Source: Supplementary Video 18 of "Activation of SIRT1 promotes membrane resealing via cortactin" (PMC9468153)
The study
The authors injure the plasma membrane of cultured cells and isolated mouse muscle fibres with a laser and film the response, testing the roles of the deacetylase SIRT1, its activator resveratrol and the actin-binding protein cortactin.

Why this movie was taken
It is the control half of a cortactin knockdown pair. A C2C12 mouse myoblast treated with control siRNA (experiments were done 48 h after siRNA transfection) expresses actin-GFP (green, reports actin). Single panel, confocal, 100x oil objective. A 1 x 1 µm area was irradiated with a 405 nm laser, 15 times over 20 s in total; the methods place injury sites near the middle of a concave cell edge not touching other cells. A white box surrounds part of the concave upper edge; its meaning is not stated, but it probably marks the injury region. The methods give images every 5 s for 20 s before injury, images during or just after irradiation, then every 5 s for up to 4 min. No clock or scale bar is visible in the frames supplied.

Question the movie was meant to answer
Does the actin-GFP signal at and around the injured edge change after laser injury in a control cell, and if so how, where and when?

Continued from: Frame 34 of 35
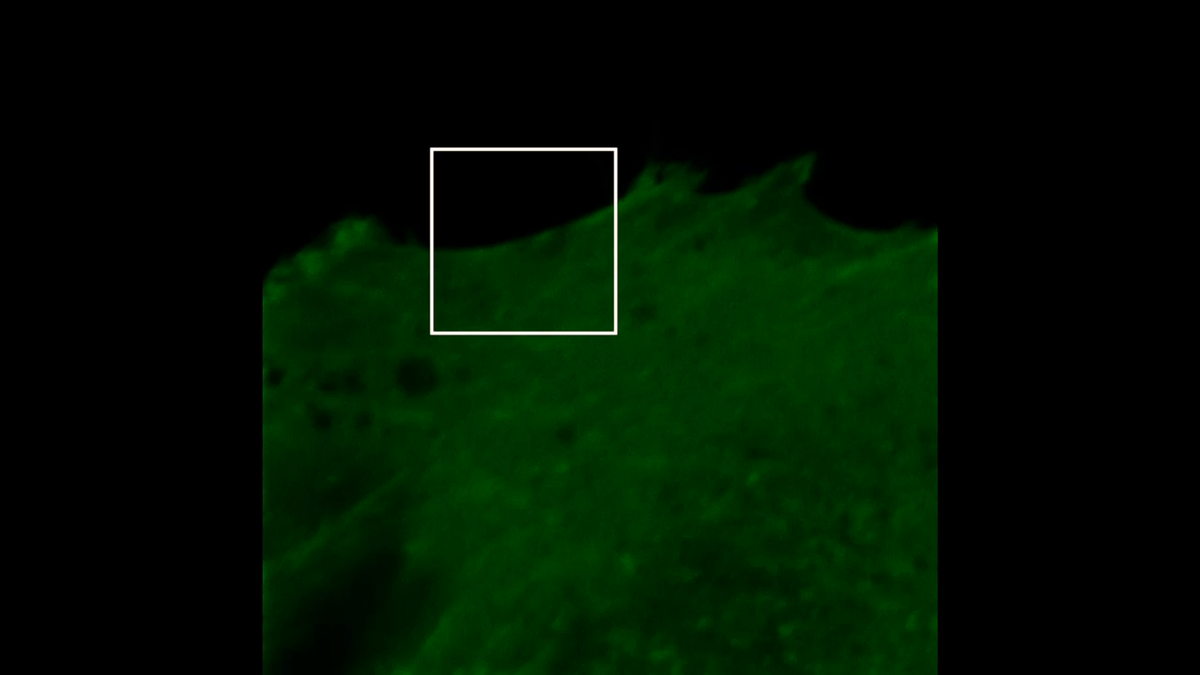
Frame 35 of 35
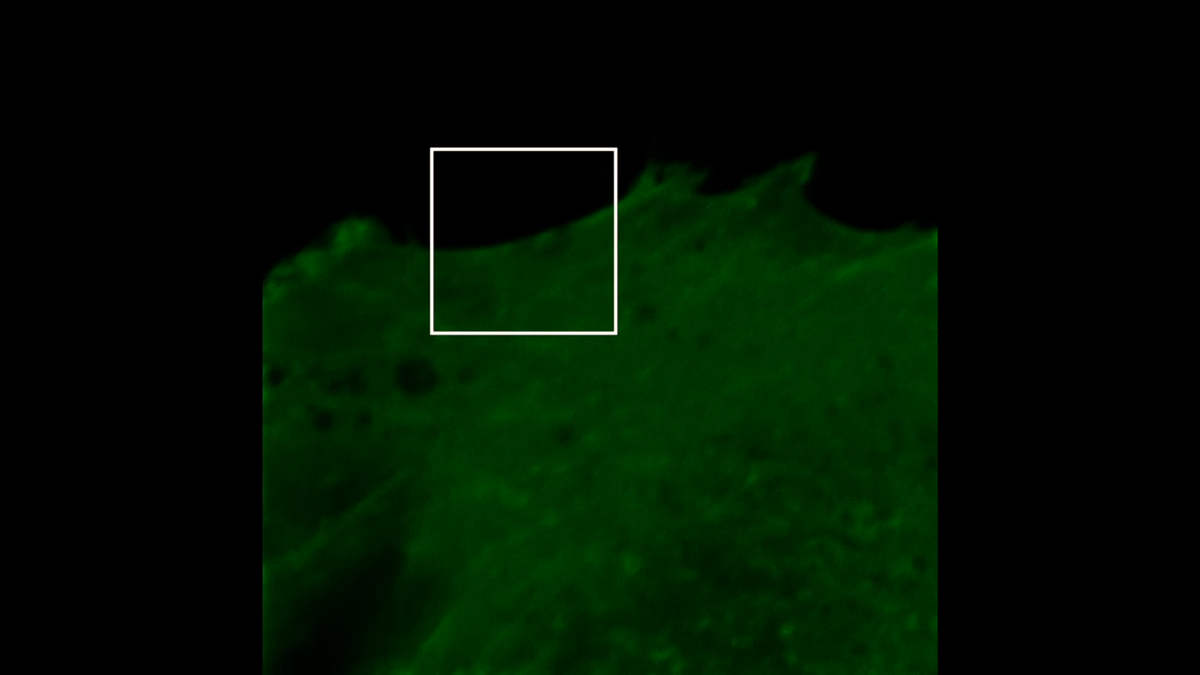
The myoblast shows no new response in this last interval: it still holds the small actin-GFP patch just under the margin, with the actin-poor zone beside and beneath it and the marginal band not restored. The wound has therefore settled into a state that changes very slowly, in which actin is probably retained by local turnover or by binding to membrane at the site, while the lost cortical band is not replaced within the movie.

The actin-poor inclusions shift and change outline only slightly, as expected from jostling in the cytoplasm or small focus changes, and none moves toward the injury. The concave edge and its flanking protrusions look as they did a frame earlier, so the remaining network probably still balances the tension.

For this control cell, the answer is a rapid local loss of actin-GFP, partial return, then a confined patch that brightens gradually until about frame 23 and persists. It is an accumulation only relative to its dim surround: even after allowing for the dimming of the cell, it stays below the level the cortical band had at that spot before injury. Whether it needs cortactin, or accompanies membrane resealing, cannot be judged from this cell alone.

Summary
The myoblast supports its concave edge with an actin-rich cortical band, probably tensed between flanking adhesions. Injury removes actin-GFP from this band locally, and the cell can draw on soluble actin and filament turnover to rebuild it. Times assume 5 s per frame and are approximate: no clock is visible, and two pre-injury frames do not match the stated 20 s baseline, so true intervals may be longer.

The band was intact in frames 1-2. At frame 3 (about 10 s), actin-GFP fell to about 15% of its level in a small notch, with dimmer fringes along the band, through filament loss, bleaching, displaced cytoplasm or a mixture. Faint signal returned at frame 4, already strongest at the centre. There a small patch just under the margin brightened steadily from about half the level of nearby cytoplasm (frame 4) to nearly three quarters (frame 9), parity (frame 19) and slightly above it (frame 23, about 110 s), then stayed level to frame 35 (about 170 s).

The actin-poor surround shrank to roughly half its frame 4 area by frame 29, filling least on the side toward the nearer protrusions. A deficit remained, and the bright band was not restored. The edge did not recoil abruptly; the whole arc crept inward by about a tenth of the notch's width, and its band weakened on both sides of the wound. Cell-wide dimming and softening probably reflect imaging bleach and focus drift.

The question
Yes: actin-GFP changes at the injured edge. It drops abruptly and locally at frame 3, partly returns at frame 4, and then builds up slowly in a patch just under the margin until about frame 23. The patch persists through frame 35 while the surrounding deficit gradually shrinks. I see no actin ring, spread along the edge or directed flow from elsewhere.

The movie answers where and in what order clearly, but answers how and when only partly. Bleaching by the laser confounds the loss and return, the patch barely exceeds nearby cytoplasm and stays below the band's pre-injury level, and timing is inferred. It shows neither membrane resealing nor cortactin's role, which needs the knockdown partner and replicates.

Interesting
1. The patch grows at the wound centre inside an actin-poor surround, whereas refilling from outside should brighten the rim first. The cell may assemble actin there, as Dictyostelium does at wounds (PMC9564287), perhaps on branches that cortactin stabilises (PMC11102864), or coat retained membrane with actin. Confidence is high in the order of events, moderate that actin is retained, low on mechanism. Co-imaging a membrane dye and cortactin, inhibiting Arp2/3, and bleaching the patch to measure turnover would test this.

2. The edge does not spring open when its band loses signal; its later inward creep is equal at and beside the wound. Load may be shared by the remaining cortex and bundles, or the band may be bleached but uncut. Confidence is high that there is no abrupt wound-specific recoil, low on the cause. Bleaching-only and deeper-ablation controls, with traction measurements and myosin inhibition, would separate these.

3. Away from the wound, the farther shoulder of the arc becomes blunter, its neighbouring spike fades, and the actin-poor inclusions grow more distinct over the movie. This could be ordinary protrusion turnover, a wider calcium or osmotic response, or focus drift. Confidence in a link to injury is low. Z-stacks with calcium and organelle markers, compared with uninjured cells, would test it.

